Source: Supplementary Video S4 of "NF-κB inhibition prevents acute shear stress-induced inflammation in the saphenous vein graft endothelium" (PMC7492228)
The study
The authors expose human saphenous vein segments, and cultured human umbilical vein endothelial cells (HUVECs), to sudden arterial-level shear stress and test what the NF-κB pathway does in the response.

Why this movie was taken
It is the real-time monocyte adhesion assay in a Bioflux 200 microfluidic system. Two horizontal channels hold HUVEC layers labelled with CmDiI (red). Upper channel: pre-treated with the NF-κB inhibitor BAY11-7085 (20 µmol/L, 3 h); lower channel: DMSO vehicle control. Both first had arterial shear at 12 dyn/cm² (6 h in the video legend and figure legend, 4 h in the Methods). Calcein-labelled THP-1 monocyte-like cells (green) were then flowed through at 1 dyn/cm² for 10 min. The legend gives images 33 ms apart; how playback maps to real time is unclear, as many frames are repeats. No clock or scale bar is visible in the frames supplied.

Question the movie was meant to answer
How do flowing monocytes interact with the endothelial layer in each channel, and does the number that stay attached differ between inhibitor and control?

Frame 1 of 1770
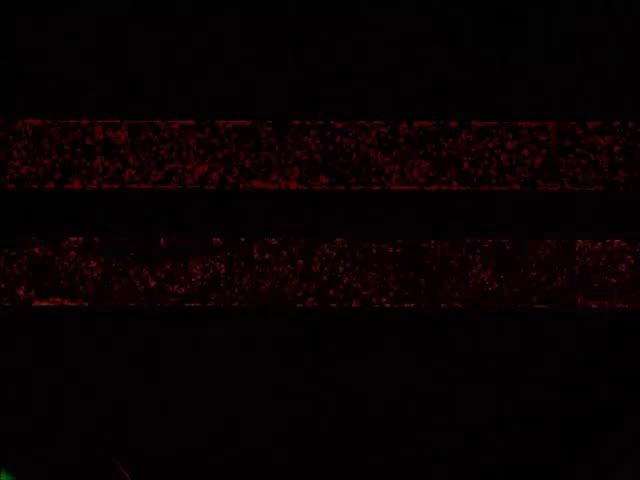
Two endothelial layers that have already been exposed to arterial shear are about to meet flowing monocytes, which will test how adhesive each has become. A quiescent endothelium holds few leukocytes. In other work, flow drives NF-κB into the nucleus of some HUVECs but not others, with little change in the average [PMC6426999]; active NF-κB can switch on E-selectin, VCAM-1, ICAM-1 and chemokines such as CCL2. Selectins and VCAM-1 capture and slow monocytes, then chemokine-activated integrins such as VLA-4 hold them firmly. BAY11-7085 is used to block IκBα phosphorylation, so the pre-treated HUVECs should have made fewer of these ligands than the DMSO controls, although compounds of this family also inactivate ubiquitin enzymes and have effects beyond NF-κB [PMC3685219]. The gentle 1 dyn/cm² flow gives bonds time to form.

At this moment the assay is at baseline: CmDiI-labelled HUVECs occupy both channels, and neither holds a clearly calcein-labelled THP-1 cell. The control layer is somewhat dimmer, with mean CmDiI signal about a tenth lower and fewer strongly labelled spots, but its signal is no more uneven along the channel than in the inhibitor-treated layer. That favours weaker dye uptake over gross endothelial loss, though compression hides small gaps. CmDiI marks membranes, so it reports where endothelium is, not its NF-κB activity.

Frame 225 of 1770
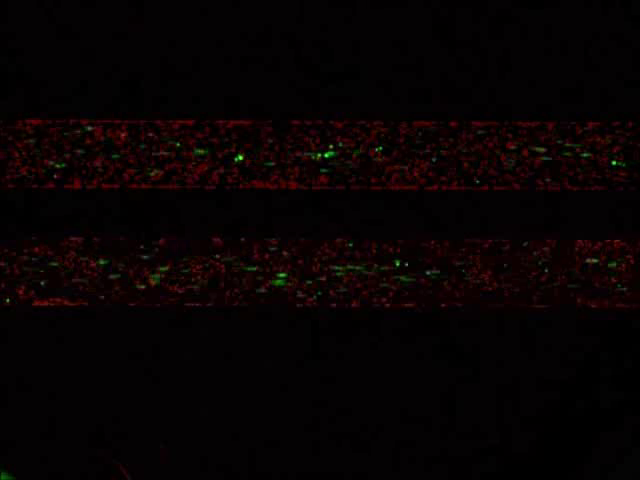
The THP-1 monocytes have entered both channels, and most are still being carried over the endothelium, while a few have begun to arrest. Calcein-labelled cells reach the inhibitor channel first and spread along it before the control front is halfway through, so the control layer has had slightly less contact time. Most appear as streaks along the flow, as expected for cells moving during each exposure.

Some compact spots hold their place while neighbouring streaks change, which indicates arrest rather than repeated frames. Each layer now has roughly eight such sites. Those under BAY11-7085 are brighter and better developed: one held cell becomes a close pair, and two or three more groups form further along. The second cell of the pair may have been captured by the first, or by the same adhesive patch of endothelium. The control's held cells are single, faint and scattered, some near its walls. NF-κB inhibition therefore has not abolished attachment and, if anything, the treated layer leads at this point, probably through its earlier start and residual or basal ligands that still support some integrin bonds. No treatment difference can be judged yet.

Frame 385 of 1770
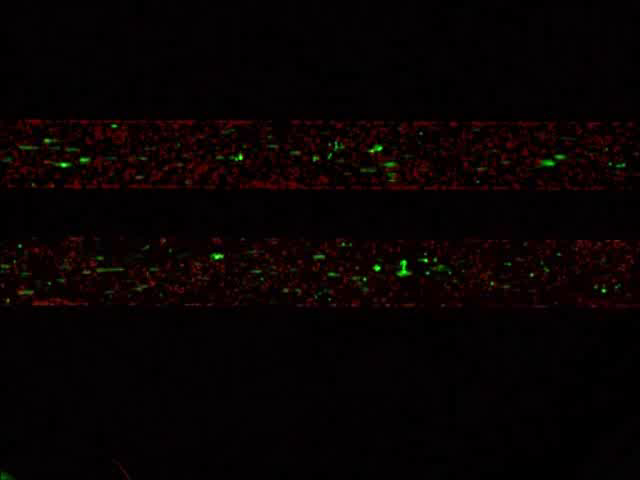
The control endothelium is now capturing monocytes much faster than the inhibitor-treated layer, despite meeting them later. Held THP-1 sites rise from about 8 to 31 along the DMSO channel, but only from about 8 to 11 under BAY11-7085. The control's arrests are scattered along its whole length and include a pair near one wall, a loose group near the opposite wall and cells toward both ends, all persisting while streaks of flowing cells keep changing around them. One arrested cell mid-channel gains neighbours and becomes a short cluster lying across the flow, though its sudden brightening at the end may include passing cells.

In the BAY11-7085 channel, the early pair and groups further along still hold monocytes, and one of those groups strengthens, so its bonds resist the flow. Away from the held sites, passing-cell signal is only about 10% higher in the control, too small a difference in supply to explain the gap. This fits NF-κB-dependent ligands, probably including VCAM-1 and E-selectin, making each contact in the control likelier to end in integrin-mediated arrest. Clusters could reflect ligand-rich patches or capture by already bound monocytes, and off-target drug effects remain possible.

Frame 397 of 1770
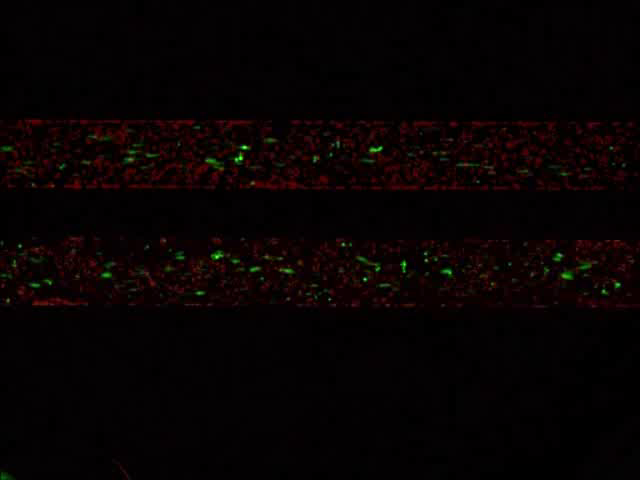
Firm adhesion changes little over this short interval; mostly, flowing THP-1 cells replace one another above those already held. In the control, the cross-flow cluster loses its broad base almost at once but keeps its narrow column, so the earlier brightening was largely cells passing or touching briefly, while the core stayed bound. The small group beside it, near the wall, also persists, consistent with integrin bonds that outlast many passing cells.

The BAY11-7085 layer still holds its early pair and a mid-channel site, while a large bright group further along is swept away. A bright cell now sits beside the pair, perhaps newly captured. Several bright, slightly elongated cells also appear along the control, but the last images look like repeats, so their stillness cannot be read as arrest. The control currently carries many bright passing cells, so greater delivery could contribute to its higher capture alongside NF-κB-dependent ligands.

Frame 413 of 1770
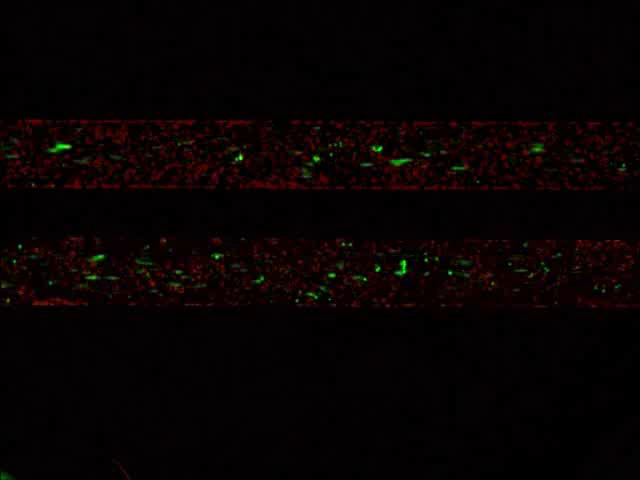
The control endothelium keeps more monocytes bound through another turnover of flowing cells, but I see no clear burst of new arrests. Most of the bright, elongated THP-1 cells seen earlier along the DMSO channel are gone almost at once, so they were in transit. The cross-flow cluster, the pair near one wall, the loose group by the other and a compact cell upstream all remain. The cluster briefly widens at its base, then at its top, then at its base again, as if passing cells touch or overlie it while the integrin-bound core holds.

In the BAY11-7085 channel, the bright cell beside the early pair has left, so it was not the new capture I suggested. The pair stays. Further along, a faint held site flares into a broad patch, then shrinks to a compact bright spot: possibly one cell retained from a passing group, though it needs longer to confirm. Residual ligands thus still hold cells, probably at fewer sites.

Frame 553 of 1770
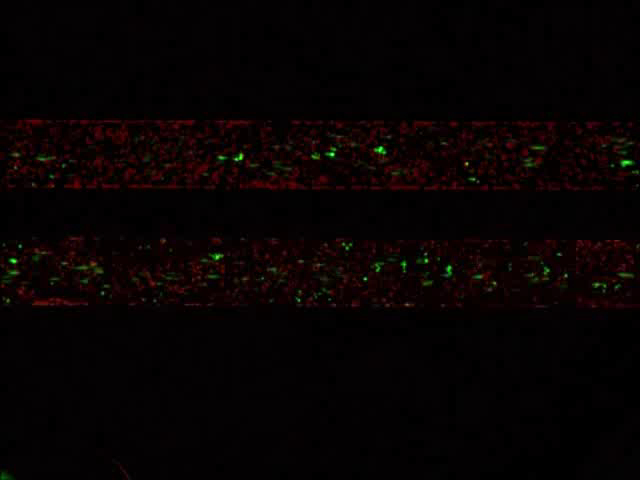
Both endothelial layers are now adding monocytes, some beside cells already held and some at new sites. Held sites rise from about 37 to 48 in the control and from about 11 to 16 under inhibition. In the control, the largest gain is by the wall opposite the pair, where the loose group fills into a string of compact THP-1 cells early in the interval. The wall pair gains a third cell midway and keeps it while flowing cells turn over, and the cross-flow cluster keeps its narrow core. Further along, a small, recently held cell suddenly becomes a bright column at the end, which could be new recruitment or a passing group.

The BAY11-7085 layer is not static either: mid-channel sites grow into compact clusters that survive repeated passes, a long-held single cell near one wall is joined by a second, and a new cell arrests upstream and stays. This strengthens the case that residual or NF-κB-independent ligands still support firm arrest. Growth at occupied sites probably reflects locally ligand-rich endothelium, bound monocytes capturing others, or slowed flow around them. Passing-cell signal is now nearly equal in the two channels, so the control's larger gain is consistent with greater NF-κB-driven adhesiveness, with inhibition only partial.

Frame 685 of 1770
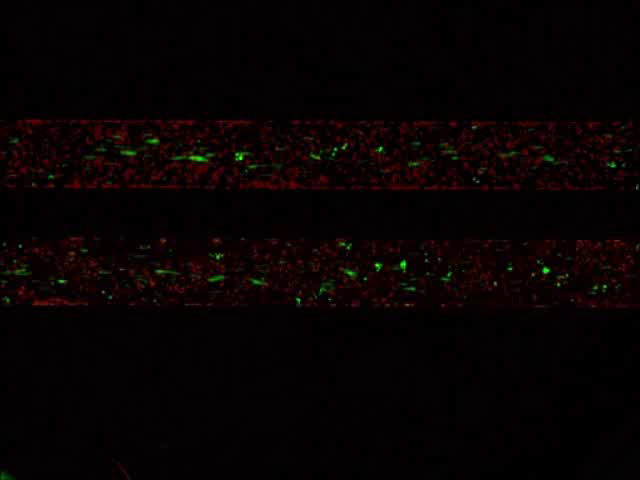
Firm adhesion is now dominated by retention, with new captures slow in both layers. In the control, the wall trio, the cross-flow core and several small sites upstream and downstream outlast repeated turnovers of flowing THP-1 cells, and about 51 sites are held, compared with 48 before. The string by the opposite wall fills further, though its brightness fluctuates. The bright column I left open fades almost at once, so it was mainly a passing group.

The BAY11-7085 layer keeps its early pair, and a mid-channel cluster resolves into a short chain of small cells that stays. Neighbouring clusters brighten and dim as cells pass, but what they hold hardly changes, and the total stays near 15. Of the sites already held around frame 385, nearly all are still occupied in both layers, 38 of 39 in the control and 12 of 13 under inhibition. Such similar retention suggests that inhibition mainly lowers the chance of capture, while the bonds that do form, probably integrin-mediated, hold similarly well at this gentle shear.

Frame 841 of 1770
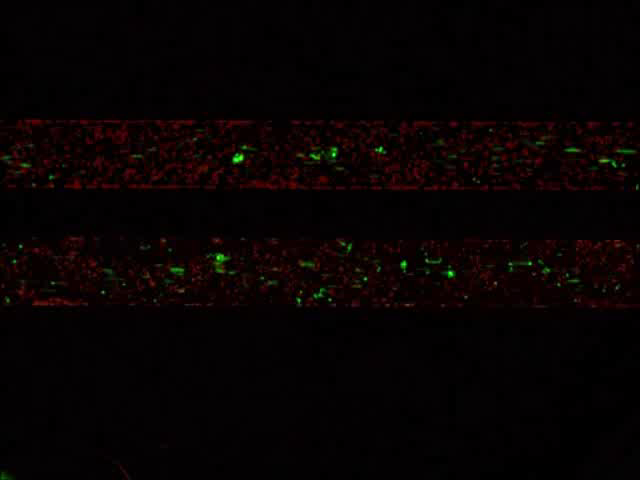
Both layers are in a holding phase: bound monocytes stay put through many turnovers of flowing THP-1 cells, with only about three sites added in each. In the control, the groups near both walls, the cross-flow core and small cells between them all persist, and single cells settle among those already held toward the far end. A near-wall group repeatedly swells and shrinks, then ends bright with a trailing extension, so that last enlargement cannot yet be called recruitment.

The BAY11-7085 layer behaves similarly at fewer sites. Its early pair and mid-channel chain stay, while a neighbouring small cluster flares and contracts more than once. The pair looks fuller at the end, but this too needs time. Such flares could be flowing cells passing above bound ones, or brief tethers between leukocytes, such as those PSGL-1 and L-selectin can form. Flowing cells turn over completely from one image to the next, so the movie cannot separate the two, or show whether contact or integrin arrest limits capture. The control's lead in held sites still comes mostly from its earlier burst.

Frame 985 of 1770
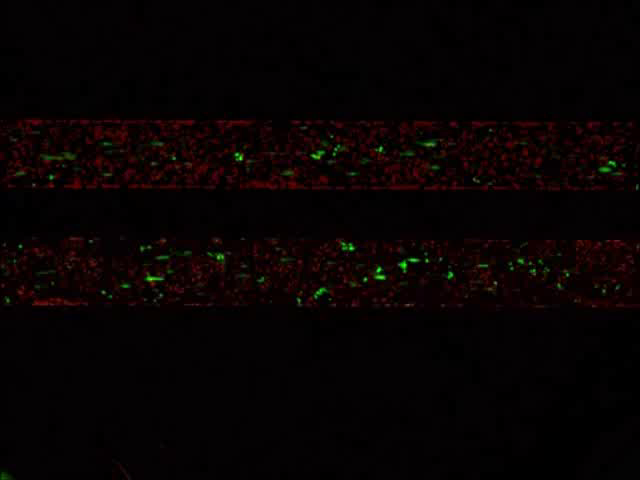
The control endothelium is enlarging its groups of held monocytes, while the inhibitor-treated layer stays nearly flat. Toward the far end of the DMSO channel, a small set of held cells grows into a loose group of compact THP-1 cells, though the latest arrivals need longer to confirm. The trio near one wall becomes a fuller pair of bright clumps midway and stays that way, the string by the opposite wall fills, and the cross-flow core broadens from a column to a wedge that outlasts later passes. Because most arrivals join occupied places, the number of separate sites hardly rises, but the area covered by held cells grows by roughly a tenth. Adhesive endothelium, probably displaying NF-κB-dependent VCAM-1 and E-selectin, or capture by bound monocytes could each produce this.

The BAY11-7085 layer mainly retains its cells: the early pair, the mid-channel chain and the neighbouring sites persist without clear gain in area. The pair's fuller look soon disappears, as does the trailing extension on the control's near-wall group, so neither was a lasting arrest. Passing-cell signal is about equal in the two channels, so lack of supply is unlikely to explain the slower gain under inhibition.

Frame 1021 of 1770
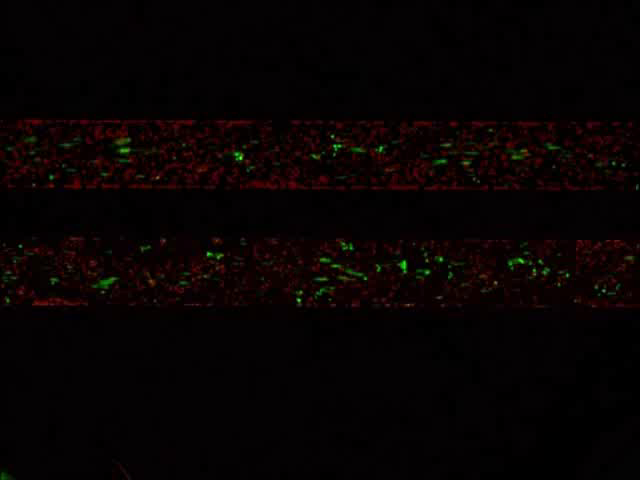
The control endothelium is consolidating its recent captures: the loose THP-1 group toward the far end outlasts several turnovers of flowing cells, so most of those arrivals I left open were firm arrests. The wall trio, the broadened cross-flow core and the chain by the opposite wall also hold. Between the chain and the core, two small monocytes that were already held become clear once a brighter passing cell leaves, though flowing cells partly obscure one at the end. A few compact cells gather still further along, too recently to call arrested.

Some passing monocytes near the core now appear as oblique streaks, perhaps deflected by bound cells. Such disturbance could help arrivals touch the endothelium near occupied sites, alongside local NF-κB-dependent ligands.

In the BAY11-7085 layer, the early pair and two mid-channel sites brighten in turn, then shrink back to their held cells. One compact monocyte, however, appears beside the mid-channel chain early in the interval and stays through the following turnovers, a new arrest under inhibition. Capture there is therefore slow rather than absent, as expected if some endothelial cells keep enough ligand.

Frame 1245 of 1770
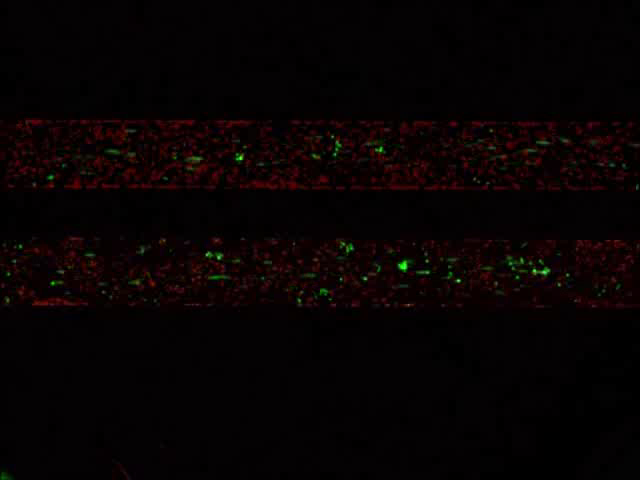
Firm adhesion shows most clearly when passing monocytes briefly thin out midway, although this is a dip of a few images rather than a sustained lull. The control still holds cells at about 60 sites, including the cross-flow core, groups by both walls and the far-end group, whereas the BAY11-7085 layer holds about 23: its early pair, the mid-channel chain, neighbouring clusters and scattered single cells. The control's lead is therefore not just flowing cells, which fits NF-κB-dependent ligands making arrest likelier.

The control keeps adding a few cells. One compact THP-1 cell settles between the opposite-wall chain and the core, another settles downstream of the core beside a site that flares and fades, and the group near the wall upstream of the trio ends as two clear bright clumps. The late arrivals beyond the far-end group mostly fade, so few arrested. The chain near the opposite wall thins toward the end; some cells may have detached, or overlying cells may have left. The core and far-end group finish brighter, too recently to count as recruitment.

Under inhibition, the mid-channel chain thickens through several turnovers and then loses most of the addition, which suggests one or two cells held temporarily and then released, though a run of passing cells could look similar.

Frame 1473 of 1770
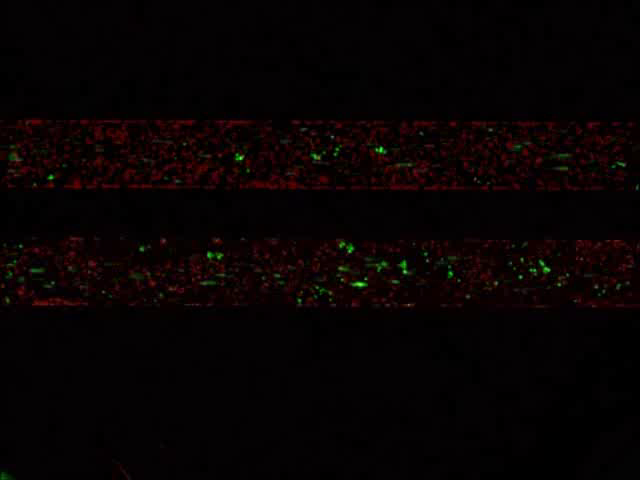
The control endothelium keeps strengthening adhesion at occupied sites, while the inhibitor-treated layer mostly retains early captures. In the DMSO channel, the wall trio becomes a compact bright pair of clumps early in the interval, its held area growing by about a fifth and staying so as traffic changes. That is consistent with one or two lasting captures, or with bound cells packing together; the two clumps near the same wall upstream also persist. The core's late brightening vanishes almost at once, so it was overlying cells, and the core keeps its wedge shape. The far-end group also loses its bright string but keeps several separate compact cells. The chain by the opposite wall persists and refills, so the thinning I noted was not wholesale detachment.

In the BAY11-7085 layer, a large bright group reaches the mid-channel sites and is soon gone, leaving the held cells. A small cell beside the early pair is a faint site occupied for much of the movie, not a new arrest, but one more cell joins the few held at the far end and stays. With about 66 sites in the control and 26 under inhibition, long retention in both channels still suggests that NF-κB inhibition mainly lowers arrest probability, probably through fewer ligands.

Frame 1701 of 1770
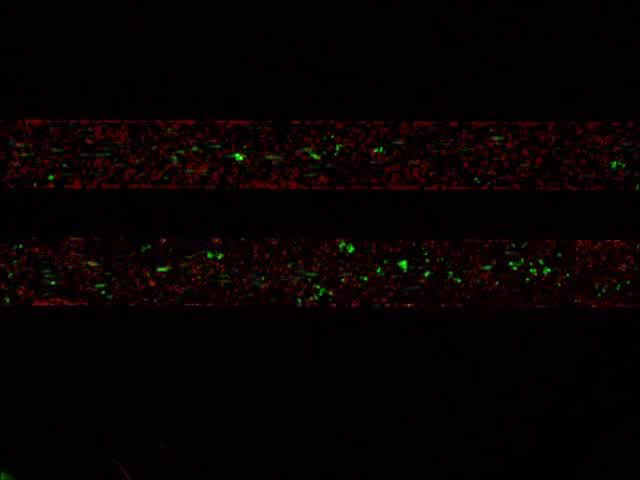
Close to the end of the movie, the control endothelium is still adding a few monocytes, mostly beside cells already held. In the DMSO channel, a compact THP-1 cell arrests a short way downstream of the cross-flow core partway through and is still there at the end, and another joins the far-end group. The core itself keeps the wedge shape and size it already had, swelling only when cells pass over it, so it shows retention rather than new recruitment. The groups near both walls and the scattered far-end cells hold; the chain by the opposite wall gains a small cell and brightens late, too recently to judge fully.

The BAY11-7085 layer keeps its early pair, mid-channel chain and neighbouring clusters. A faint cell appears beside the chain and stays, while the small one near the early pair is hardly detectable by the end and may have detached, so the layer shows no net gain. The bright group at its far end lies over a few cells that were already held. The control now holds about 68 sites against 21 under inhibition, consistent with NF-κB-dependent ligands promoting arrest, though neither ligands nor NF-κB activity can be seen here.

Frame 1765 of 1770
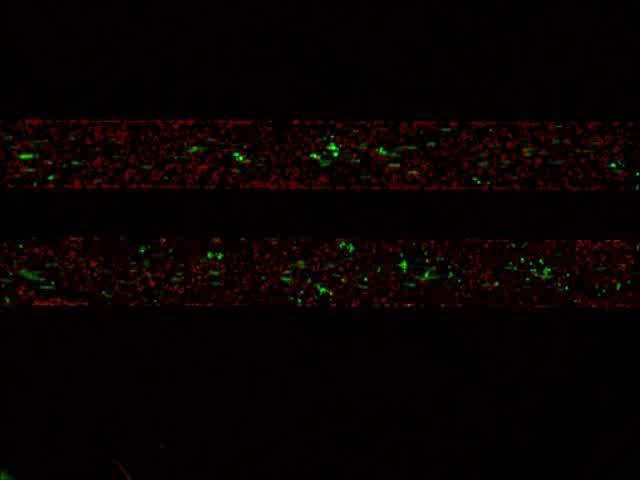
The assay ends in retention: both endothelial layers hold the monocytes they captured earlier, with no lasting gain I can confirm in either. In the control, the groups near both walls and the scattered far-end THP-1 cells outlast the changing traffic. The core briefly gains a broad base and loses it again, so that was passing or overlying cells, and it finishes as the same compact wedge.

In the BAY11-7085 layer, the early pair swells midway and returns to its held cells, and the mid-channel chain flares, shrinks, then flares again at the end. The neighbouring clusters persist, and a few cells at the far end remain once the brighter passing signal clears.

The control finishes with about three times as many occupied sites, roughly 68 against 23, although similar numbers of monocytes were passing through the two channels. That is consistent with NF-κB-dependent ligands raising arrest probability. Of the sites held around frame 385, 37 of 39 in the control and 11 of 13 under inhibition are still occupied, so the durable bonds under inhibition point to residual or NF-κB-independent adhesion. Ligands were not imaged, and there is only one channel per condition.

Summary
Active NF-κB in endothelium can, in other work, raise selectins, VCAM-1 and chemokines, which slow passing monocytes and let their integrins lock on. Times are frame numbers because playback speed is uncertain. At frame 1, both HUVEC layers lack clear THP-1 cells. By frame 225, monocytes stream through both channels, reaching the inhibitor layer first, and each layer holds about 8 sites. The treatments separate between frames 225 and 385, when held sites rise to about 31 in the DMSO layer but only 11 under BAY11-7085. By frame 553 the counts are about 48 and 16. Growth is then slow: most monocytes pass, held cells outlast them, and many brief flares at occupied sites leave no lasting gain. Between frames 841 and 1021, the control enlarges its wall groups, core and far-end group, while the inhibitor layer gains a few single cells. By frame 1765, about 68 sites are held in the control and 23 under inhibition. NF-κB inhibition probably lowers the chance of capture more than the durability of established bonds.

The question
Largely answered for these two channels. In both, most monocytes pass and a minority attach firmly. The control ends with about three times as many held sites (2.6 to 3.4 times, depending on how bright a site must be), spread along its whole length. Supply does not explain this: away from held sites, passing-cell signal in the control is 0.9 to 1.3 times that in the inhibitor channel. Adhesion is reduced, not abolished. These are sites, not cells, because clumps count as one or two. Flowing cells turn over completely between images, so rolling and brief tethering cannot be separated from passing overhead. There is one channel per condition, and ligands and NF-κB activity were not imaged. BAY compounds also act on ubiquitin enzymes [PMC3685219], so the mechanism remains inferred.

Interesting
1. Under BAY11-7085, held sites lie closer together than chance placement would give, whereas control sites are barely distinguishable from random (frames 1600–1765). Inhibition may leave only a few adhesive patches in an otherwise poorly adhesive layer. In other work, NF-κB activity under flow varies from one HUVEC to the next [PMC6426999]; capture by bound monocytes could also cluster arrests. The pattern is fairly certain, its cause is not. Map VCAM-1, E-selectin and nuclear p65 after the assay, and block PSGL-1 or L-selectin.

2. Held cells rarely leave in either layer: of sites held near frame 385, 37 of 39 in the control and 11 of 13 under inhibition remain at the end. Retention is fairly certain, although one cell could replace another unseen and the inhibitor sample is small. Residual or NF-κB-independent ligands are a moderate to weak explanation. Raise shear stepwise to measure detachment in both layers, with VLA-4 or β2-integrin blockade.

3. Monocytes held under inhibition sit where CmDiI was weak before they arrived, at about 60% of the layer's average; in the control this preference is slight. Some residual adhesion may therefore be to gaps, exposed substrate or thinly spread endothelium. The control layer is about a tenth dimmer overall but no patchier, so bare areas are not a strong explanation for its higher adhesion. The association is moderately certain, given few independent groups and heavy compression; its meaning is uncertain. Stain VE-cadherin and nuclei, then score adhesion on covered and bare areas, including cell-free channels.

